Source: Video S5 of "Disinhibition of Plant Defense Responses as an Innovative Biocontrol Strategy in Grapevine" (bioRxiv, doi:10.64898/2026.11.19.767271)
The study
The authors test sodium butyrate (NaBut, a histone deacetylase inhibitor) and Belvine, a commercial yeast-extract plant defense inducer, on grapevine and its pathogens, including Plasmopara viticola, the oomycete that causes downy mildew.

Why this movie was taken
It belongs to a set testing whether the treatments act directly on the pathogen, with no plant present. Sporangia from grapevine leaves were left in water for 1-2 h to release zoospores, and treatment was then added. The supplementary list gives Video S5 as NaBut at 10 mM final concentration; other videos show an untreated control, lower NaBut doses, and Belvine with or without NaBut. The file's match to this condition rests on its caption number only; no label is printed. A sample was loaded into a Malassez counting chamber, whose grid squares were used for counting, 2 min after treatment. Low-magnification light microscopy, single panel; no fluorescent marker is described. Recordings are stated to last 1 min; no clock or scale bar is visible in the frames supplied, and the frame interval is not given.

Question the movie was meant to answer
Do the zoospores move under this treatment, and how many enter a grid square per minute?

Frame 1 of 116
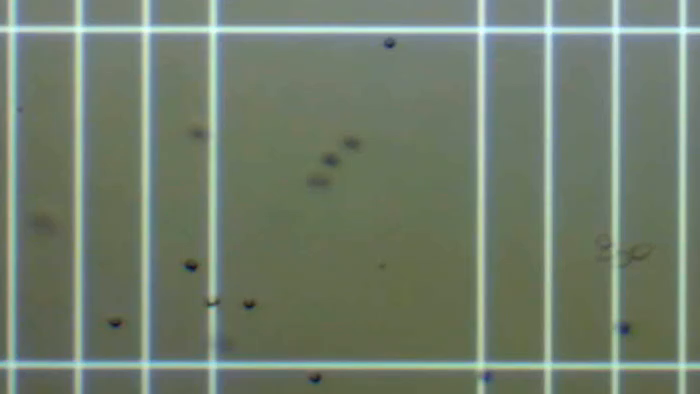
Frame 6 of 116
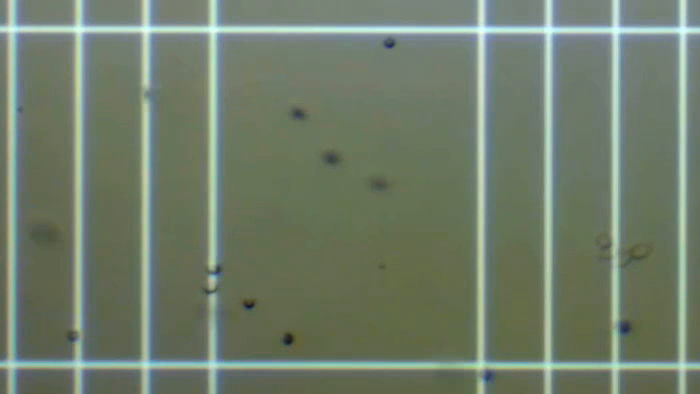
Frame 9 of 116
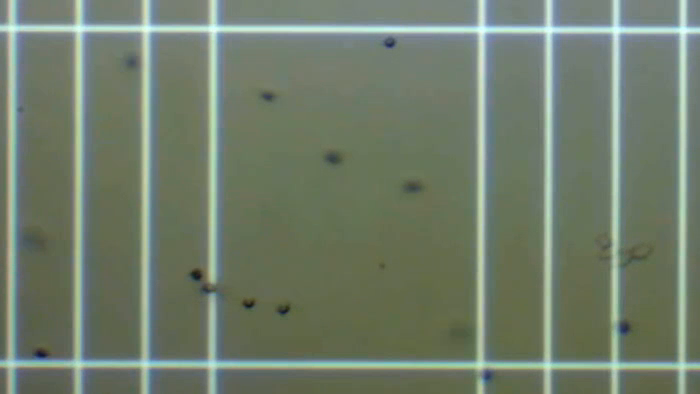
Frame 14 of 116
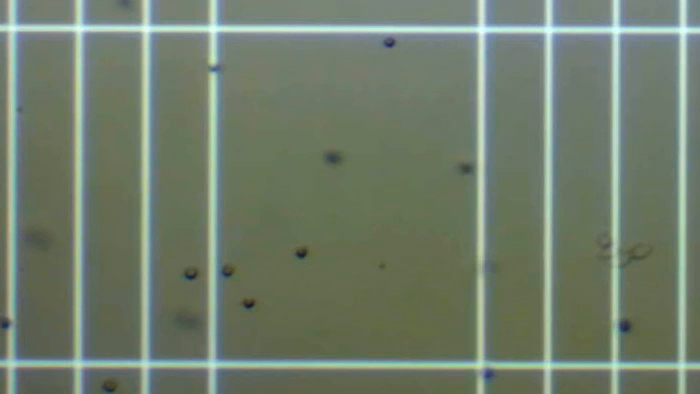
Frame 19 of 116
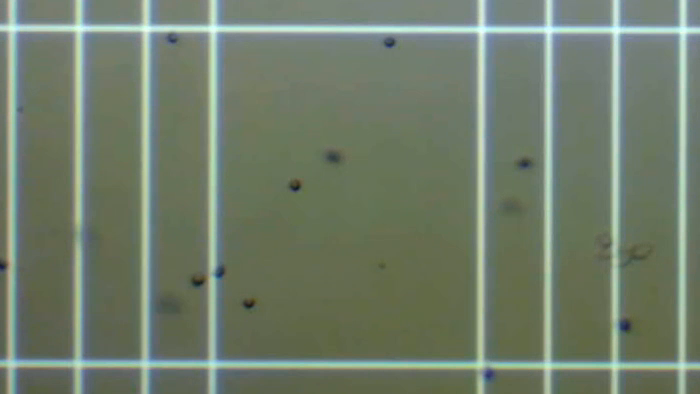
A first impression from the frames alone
At 10 mM swimming becomes intermittent, with reversible slow or stalled bouts beside full-speed cells. Seen: individual cells stall, loop or creep, then resume, while neighbours keep swimming in the same frames. My summary tracking gave 26% of five-frame stretches under 20 µm here, against 2% in the companion control, with 1 and 5 mM resembling control in median displacement. Knowledge: zoospores turn by altering flagellar beating, and butyrate is a weak acid that can enter cells as butyric acid. Inference: an effect within minutes is probably too fast for altered transcription after histone deacetylase inhibition. Cytosolic acidification, added sodium or osmotic and ionic stress are more likely routes. A steep step between 5 and 10 mM would be notable, but each dose is one field.

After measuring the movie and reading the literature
High-dose butyrate clip: many zoospores swim in stops
In the single clip at the highest butyrate dose, 11 of 23 tracks of swimming downy mildew spores spent at least a fifth of their time nearly stalled, against 16 of 106 tracks in four clips at no or lower doses; whether butyrate is the cause is untested.

Zoospores of the grapevine downy mildew pathogen swim by two flagella and normally alternate runs with brief stops. The question was whether 10 mM sodium butyrate adds reversible stalling. The decisive tests, replicate 10 mM fields and salt and acid controls, are not in the files, so cause is untested.

The excess is there in this one clip. After correcting a 1-px drift and removing immobile cells, 30% of five-frame stretches cover less than 20 µm, against 5.7% in the control and 7-8% at 0.1, 1 and 5 mM. By track, 11 of 23 are at least one-fifth slow, against 16 of 106 in the four other clips. The path is short too, so cells lose speed rather than merely loop. Of 27 slow bouts, 21 end in fast swimming, and stalls are visible in sharp focus. The first reader's 26% is close; the control figure is nearer 6% than 2%.

Artefacts do not account for it alone. Frame timing is irregular, but also at 1 and 5 mM, which show no excess. Sharp and blurred cells are equally slow. Close neighbours raise slow swimming in every clip, yet far from neighbours the 10 mM clip is still at 20% against 5-9%.

Several measurements urge caution. The right side of the field looks like control, the slow share falls from 31% to 11% through the clip, and 8 of 17 long tracks are hardly affected. Only the comparison with control survives correction for four tests. Bouts are more numerous, not more reversible, and 5 mM is intermediate in bout rate.

The paper reports reduced motility only at 10 mM, to about half, using entries into grid squares. It describes no swimming states in the passages read. In these clips entries follow cell density: 17, 17, 5, 4 and 9 across doses, or about 1.6, 1.7, 0.9, 0.9 and 1.0 per motile cell, which does not support 10 mM as special. The 5-to-10 mM step is unproven, as the paper's 5 mM bar is not separated from either neighbour.

The nearest known result is ionophore-slowed P. viticola zoospores that then stop and lyse; alternating speed under a calcium-signalling inhibitor in another organism and native stops in Phytophthora are also known. What is left as new is resumed swimming at 10 mM butyrate, in one clip. The useful next test is blinded replicate tracking at 5 and 10 mM with true timestamps, matched density, NaCl and pH-matched acetate.

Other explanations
1. Normal run-and-turn or pre-encystment behaviour over-sampled in one field or batch (about 25%). For: slow bouts occur in every swimmer movie; patchiness; falling slow share; slow cells stay in view longer and are over-weighted. Against: the four other clips all have much less, and the per-track difference persists (11/23 against 16/106).

2. Contact, crowding or gathering near still cells (about 5% as the whole cause). For: slow share in main is 46% with a neighbour within 30 µm against 20% beyond 60 µm; the same direction appears in all four others (11, 26, 12 and 14% near, against 5, 5, 9 and 7% far). Against: beyond 60 µm main is still 20%; away from the still cell it is 19%.

3. Uneven frame timing (about 5%). Steps rise and fall together across cells in main, 1 and 5 mM but not in control or 0.1 mM. Against: 1 and 5 mM share the jitter without the excess; 10-frame windows still differ; cells differ within the same frames.

4. Depth or vertical swimming (about 3%). Sharp and blurred halves are equally slow, 22.9% and 23.1%.

5. Tracking swaps or immobile cells counted as swimmers (about 2%). Immobile cells were excluded; examples were checked by eye, but not every track.

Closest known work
Nearest: PMC5114239 (opened, passages): macrotetrolides on P. viticola zoospores; swimming rapidly slowed or spun in tight circles, then stopped and lysed. Same: same species, rapid chemical slowing of swimmers. Differs: ionophore compounds, irreversible course, no bout measurements. Left as new: resumed swimming in the same track, at 10 mM butyrate, in one clip.

PMC9068220 (opened): untreated Phytophthora parasitica alternates runs (about 1.0 s) with stops (about 0.37 s). Same: reversible stops are native. Differs: untreated; such stops would be shorter than one frame if the clip lasts 1 min.

PMC11554144 (opened): glutamate raises Phytophthora turning rate with speed unchanged. Differs: here path length itself drops.

PMC8921600 (opened): calcium antagonists slow Spongospora zoospores and one gives alternating high-low speed. Same: chemically induced uneven swimming. Differs: a phytomyxid, other agents.

PMC6068391 (opened): same Malassez count on P. viticola; a plant extract stops motility at 2 min. Differs: no intermittent state in the passages read.

PMC8374439 (opened): lauric acid on P. sojae; passages returned cover growth and zoospore release, not swimming.

Abstract openings only: PMC7409359 (potassium-induced zoospore aggregation) and PMC5112689 (oomycete histone deacetylases).

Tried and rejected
First tracking pass on the unregistered main movie gave false grid-line tracks; replaced after drift correction.

Brownian motion of still cells as a clock: uninformative, because some are stuck and some main-movie traces are contaminated. Absolute speeds are therefore not given; the frame interval would be about 0.5 s if the clip really lasts 1 min.

Depth and whole-movie timing artefacts rejected as sufficient. Progressive poisoning within the clip is not supported, as the slow share falls.

A higher reversible fraction per bout at 10 mM is not supported (12/27 against 5/7 in control). Entry count as independent support from these clips is not supported.

Videos S7 and S8 were not in the files offered.

